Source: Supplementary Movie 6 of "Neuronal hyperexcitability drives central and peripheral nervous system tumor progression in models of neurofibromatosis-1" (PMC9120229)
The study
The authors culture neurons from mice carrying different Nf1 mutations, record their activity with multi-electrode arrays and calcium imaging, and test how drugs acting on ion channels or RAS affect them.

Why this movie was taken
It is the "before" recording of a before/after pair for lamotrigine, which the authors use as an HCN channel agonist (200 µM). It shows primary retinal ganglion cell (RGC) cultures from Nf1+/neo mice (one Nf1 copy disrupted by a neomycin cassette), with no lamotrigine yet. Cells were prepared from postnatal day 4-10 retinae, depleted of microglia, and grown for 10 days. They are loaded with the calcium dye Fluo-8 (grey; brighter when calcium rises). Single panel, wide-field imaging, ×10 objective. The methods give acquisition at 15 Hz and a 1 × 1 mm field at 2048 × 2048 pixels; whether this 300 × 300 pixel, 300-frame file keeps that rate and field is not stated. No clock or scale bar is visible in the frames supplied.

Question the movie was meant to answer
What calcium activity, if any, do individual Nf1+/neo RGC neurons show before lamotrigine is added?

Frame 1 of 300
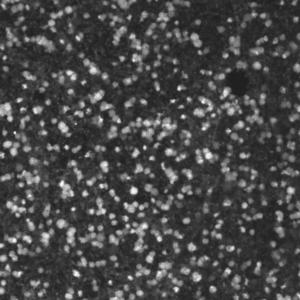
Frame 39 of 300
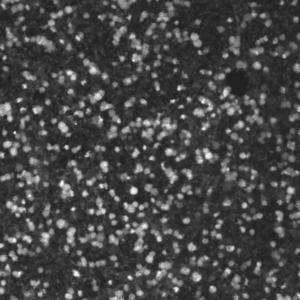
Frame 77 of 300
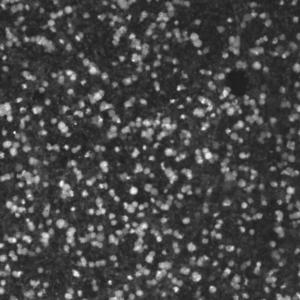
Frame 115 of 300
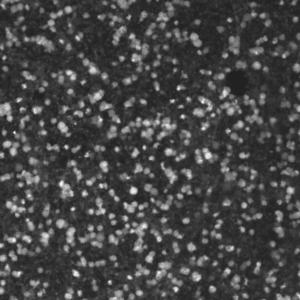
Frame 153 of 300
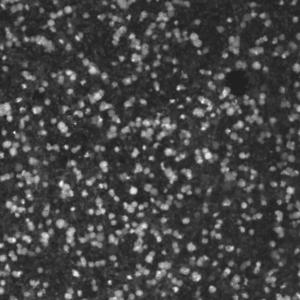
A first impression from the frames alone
All detected activity is in dim cells, while hundreds of bright somata are silent. The bright somata keep their rank and stay flat to within about 3%, while dim cells rise 20-55% above rest. A rise equal in absolute light would have been seen on a bright soma, so the split is not just a masking effect unless their dye is near saturation. The bright group could have raised resting calcium (injury, depolarization block), heavy dye loading, or be another cell type. If brightness marks poor calcium handling, the culture is mostly unhealthy or inactive and the genotype and drug effects rest on a small surviving subset.

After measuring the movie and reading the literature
Only dim cells flicker here; bright cells stay silent
In this dye-loaded mouse retinal culture all 28 clearly pulsing cells were dim and none of 492 bright cell bodies pulsed, but in two of the paper's other recordings some bright cells did, so brightness alone does not mark silent cells.

What cannot be tested comes first: the movie has no measure of resting calcium, survival or cell identity, so why bright cells are silent is open. A check across movies also went partly against the general claim.

In Movie 6 the observation holds. I located calcium pulses from their own pixel pattern. All 28 clear active cells are dim at rest (4 to 48 counts above background), and none of 492 brighter cell bodies is an activity centre. A second test with a fixed threshold also found none. Bright cells that first seemed active were borrowing light from dim neighbours. A few slow, weak fluctuations on bright cells were set aside as drift.

This is not masking. Real dim-cell waveforms added to bright somata were found in 18 of 20 at 10 counts and 19 of 20 at 20 counts; a typical real event is 21 counts. Bright somata fluctuate by 1.6% typically and 3.6% at most, so the 3% estimate was fair apart from a steady 15% decline, probably bleaching.

Movies 1 (wild type) and 4 (Nf1+/neo) show the same split. Movie 7 does too but is the same field. Movies 2 and 3 do not: in Movie 2, 24 of 45 moderately bright somata are active, and in Movie 3, 29 of 143, plus up to 11 of the 46 brightest, at least one by spill-over. So the split belongs to some wells, those crowded with bright cells, and is not a rule of brightness or of genotype.

The likeliest reading, about 60%, is that the silent bright cells are a varying mixture of other retinal cells and stressed or overloaded cells. The culture is whole retina depleted only of microglia, so many cells need not be ganglion cells. Two somata in Movie 7 suddenly lost their light, as rupturing cells would. But 294 of 499 bright cells stay bright into Movie 7, so most are not simply dead. Cell width, which I first took as evidence of different types, failed a like-for-like comparison.

The first reader was right about the split and right that masking does not explain it. The larger claim, that the culture is mostly unhealthy and the drug effects rest on survivors, is not shown. The paper does not report the split; it plots rates from at least three neurons per well. Very bright Fluo-4 cells were already known to be dead or dying in hair cells, and many loaded retinal cells are normally silent. This is a useful caution, of modest interest. High potassium then ionomycin, a death stain and RBPMS in the same field would decide it.

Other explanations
1. Masking: excluded in Movie 6 for rises of 10 counts or more (87-95%); rises under about 3% would be missed. Under 3%.
2. Dye near calcium saturation in bright cells: not excluded; no ionophore or high-potassium step in Methods. Needs abnormally high calcium, so overlaps the stressed reading. About 15%.
3. Heavy dye load buffering normal calcium: AM-dye load changes firing. Against: a 50-400% rise would have to vanish in hundreds of cells. About 10%.
4. Wells differ in prep, loading or display scale, and the split is chance association of a few active cells with the dim class: for, Movies 2 and 3. Against, 28 versus 0 of 492 in Movie 6. About 10%.
5. Only non-RGC cells or only stressed cells: sub-cases of the mixture, not separable.
6. Neighbour contamination: real for ROI hits, removed.
7. Focus or stacking: could affect brightness and width, does not by itself silence cells.
8. Compression: injections were made after decoding, so its effect on weak signals in bright cells is untested.

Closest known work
Nearest: PMC3524081 (opened at passages): Fluo-4 AM in chick hair cells; very bright cells dead or dying. Same: static brightness read as cell state. Differs: they proved it by SEM; here the cause is untested. Left as new: only the count of silent bright and active dim cells in these retinal cultures, with exceptions in two movies.
PMC2835761 (opened): fluo-4 loading induces calcium spikes in SCN neurons and, at high load, rising calcium and death. Differs: load varied on purpose. It also warns that the dim-cell pulses could be dye-influenced.
PMC9399774 (opened at passages): silent cultured cortical neurons die more often, but baseline GCaMP6s fluorescence did not differ between groups, which speaks against brightness as a general marker.
PMC4868260 (opened at passages): 23-27% of dye-loaded wholemount retinal cells spontaneously active, so silence is normal.
PMC11727817 (abstract only): Fluo-4 AM preferentially stains glia in slices.
PMC9120229: source paper, opened.

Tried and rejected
My first draft said no very bright soma pulses in any movie and that active cells are narrower than bright ones; both were withdrawn. The pixel detector proved insensitive on bright somata in Movies 2 and 3 and partly in Movie 1, and a fixed threshold found active ones in Movies 2 and 3. Widths first compared a covariance map with a mean image; compared alike, active 3.2 px (n = 8) and silent dim 3.6 px do not differ (p = 0.1) in Movie 6 though bright are 4.9 px, and active versus bright do not differ in Movies 3 and 7. So width is no evidence for a distinct active cell type.
Also rejected: loose bright cells (at most 1% shift over 1 px); a network response averaged over bright somata (none in Movie 6; about 2 surrogate SD in Movies 1, 2 and 7, where dim spots rise too). A first sizing run failed on a NaN. Eight searches (20-22, 26-28, 33, 34) found no report of this split in RGC cultures; open PMC titles and abstracts only.

